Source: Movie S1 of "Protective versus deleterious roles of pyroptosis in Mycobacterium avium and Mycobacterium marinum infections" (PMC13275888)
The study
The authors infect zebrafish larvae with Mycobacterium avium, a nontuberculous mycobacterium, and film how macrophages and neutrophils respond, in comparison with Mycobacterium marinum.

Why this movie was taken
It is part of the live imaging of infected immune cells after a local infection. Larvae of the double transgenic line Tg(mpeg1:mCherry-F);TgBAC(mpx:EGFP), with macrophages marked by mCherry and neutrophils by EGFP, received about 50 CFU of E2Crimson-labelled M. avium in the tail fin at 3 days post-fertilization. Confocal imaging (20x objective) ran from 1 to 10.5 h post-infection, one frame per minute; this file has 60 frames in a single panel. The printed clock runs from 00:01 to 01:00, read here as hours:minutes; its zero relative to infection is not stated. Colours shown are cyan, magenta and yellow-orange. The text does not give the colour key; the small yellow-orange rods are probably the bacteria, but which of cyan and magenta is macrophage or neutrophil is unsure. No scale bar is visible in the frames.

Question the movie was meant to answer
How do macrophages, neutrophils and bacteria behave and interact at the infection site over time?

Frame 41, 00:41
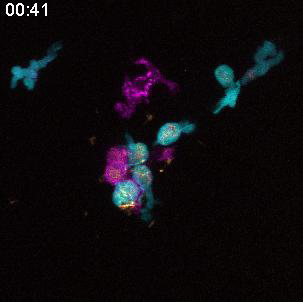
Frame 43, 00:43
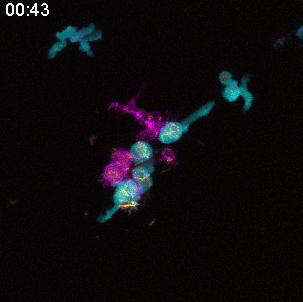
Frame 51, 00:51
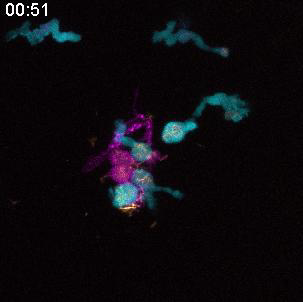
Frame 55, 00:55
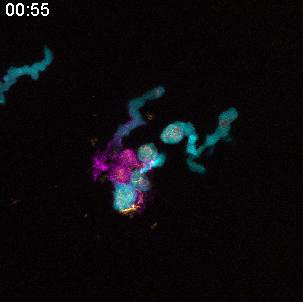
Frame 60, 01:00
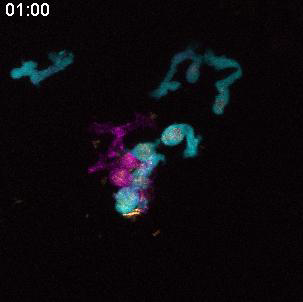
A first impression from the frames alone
A macrophage strand lines a packed neutrophil and gains bacteria, possibly by nibbling. Frames: a thin membrane strand follows the packed cell's flank at frames 39-41, brightens over it at 47-48, and from 49 contains fine bacterial signal that stays to the end, while the packed cell itself is not engulfed. Inference: the process could collect rods from the bundle, or bite off bacteria-bearing pieces of the intact neutrophil (trogocytosis-like), which would be a partial transfer route distinct from whole-cell engulfment. Overlap in projection is the main alternative.

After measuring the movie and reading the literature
Macrophage process gains bacteria beside a full neutrophil
In one event in one fish larva, bacterial signal builds up along a macrophage process lying against a bacteria-filled neutrophil; sweeping up of loose bacteria nearby fits the measurements somewhat better than biting the neutrophil, but neither was seen directly.

What could not be tested comes first. This is one event beside one neutrophil in one larva. The other movies opened show the same animal, and there are no raw z-stacks, so neither uptake by the macrophage nor the source of the bacteria is shown.

In this infected tail fin several neutrophils round up full of M. avium, and macrophages swallow some of them whole. The reader noticed one large packed neutrophil that is not swallowed, lined by a macrophage strand that later contains bacteria.

The pixels bear this out. Movies S3 and S4 proved to be the macrophage and neutrophil channels of this larva, frame for frame, so bacteria could be estimated in two ways. The strand arrives at frame 29, earlier than reported. For about twenty frames no bacterial signal is added. Macrophage fluorescence flares over the neutrophil at 47-48, and from 49-50 a bacterial crescent appears along the strand, in both estimates, lasting to 59 and weaker at 60. Bacteria-free macrophage arms do not show it. Two cautions: the same spot held as much signal at frames 7-12 without a macrophage, and other sides of the cell also changed as it shifted, though there with rising neutrophil signal rather than falling.

Collection of loose bacteria is the leading account, at about 50%. Faint bacteria lay in the gap to the right and faded after the macrophage came, with a loss about two thirds of the crescent's gain. Against it, the fading was gradual, was not immediate in the green estimate, and had begun earlier; an isolated rod was steady in one measure but faded late in another. The bundle lost nothing measurable. Overlap in depth remains a serious rival at about 25%.

Nibbling is weaker. The cleanly measured part of the neutrophil loses neither EGFP nor bacteria, and the crescent is almost EGFP-free in five of eleven late frames. Yet whole-cell bacterial signal does dip at 48, crescent EGFP is not low at onset, and a neutrophil swallowed earlier lost its EGFP within about four minutes.

The paper uses this movie for whole-cell engulfment and its figure ends at 00:30. Neutrophil-to-macrophage transfer is known for fungal spores (PMC6746390) and partial transfer of bacteria between macrophages is known (PMC4786427). The observation stands; its mechanism is open and most likely ordinary. Raw z-stacks of frames 45-52 would decide.

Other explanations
1. Projection overlap: bacteria, or the process with bacteria it already held, moving into line at another depth; about 25%. For: the paper states maximum projections for its images; the packed cell shifts ~3 px left at this time; bacteria were at this ROI earlier (frames 7-12). Against: the crescent overlies the mCherry band for about ten frames.
2. Nibbling / trogocytosis-like bite from the packed neutrophil; about 12%. For: mCherry flare over the cell at 47-48 just before the gain; whole-cell bacterial sum ~15,450 (46-47) to ~12,600-13,100 (48-50); crescent EGFP is not low at onset (18-50 in frames 49-52). Against: clean lower part loses neither EGFP nor bacteria; crescent EGFP is 2-5 in 5 of 11 late frames, where cytoplasm with that load should give roughly 90. Caveats: the upper cell is crossed by drawn tracks; EGFP of one wholly engulfed neutrophil fell 103, 68, 5 over frames 23, 25, 27, so a small bite could go dark.
3. Bundle or loose rods pushed or tilted along the flank without uptake; about 11%. For: continuity with the bundle, whose right end tilts up. Against: bundle sum steady (8.2k to 8.4-8.8k), which does not separate this from 1.
4. mCherry bleed or display artefact; about 2%: 20 frames of mCherry without gain, and two estimates agree.

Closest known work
Nearest: PMC6746390 (opened, passages): living zebrafish neutrophils pass fungal spores to macrophages through a tethered contact ("shuttling"). Same: neutrophil, macrophage, larval imaging, donor not swallowed. Different: there the spore was followed from donor to recipient; here source and transfer are not shown.
PMC4786427 (opened, passages): trogocytosis-associated transfer of Francisella and Salmonella between macrophages, with cytosol and membrane; cites M. bovis transfer between macrophages. Different: other donor, and no donor cytosol shown here.
PMC9890051 (opened, passages): same laboratory, M. avium efficiently phagocytosed in zebrafish.
PMC12043706 and PMC6499538: abstracts only, not opened.
What is left as new: one suggestive event with M. avium beside an intact loaded neutrophil. Macrophage uptake of free mycobacteria is ordinary.

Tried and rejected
MCherry bleed: rejected. Whole-cell drop in bacteria as proof of biting: rejected, absent in the clean lower region. Bundle depletion: not found. "Bacteria already there before the membrane", the reader's refutation condition: partly met, since the flank ROI was 13-23 at frames 7-12 without a macrophage and loose bacteria lay alongside, but it was low in frames 25-48. My first statement that other sectors hardly changed was wrong and is corrected in the details. My first statement that the isolated rod did not fade holds in a check only; a check shows late fading. Later fate of the packed cell in S3/S4: drawn tracks hide it. S2 as an independent case: it matched frames 266-364 of the same larva with NCC of only 0.43-0.48, so not a repeat.

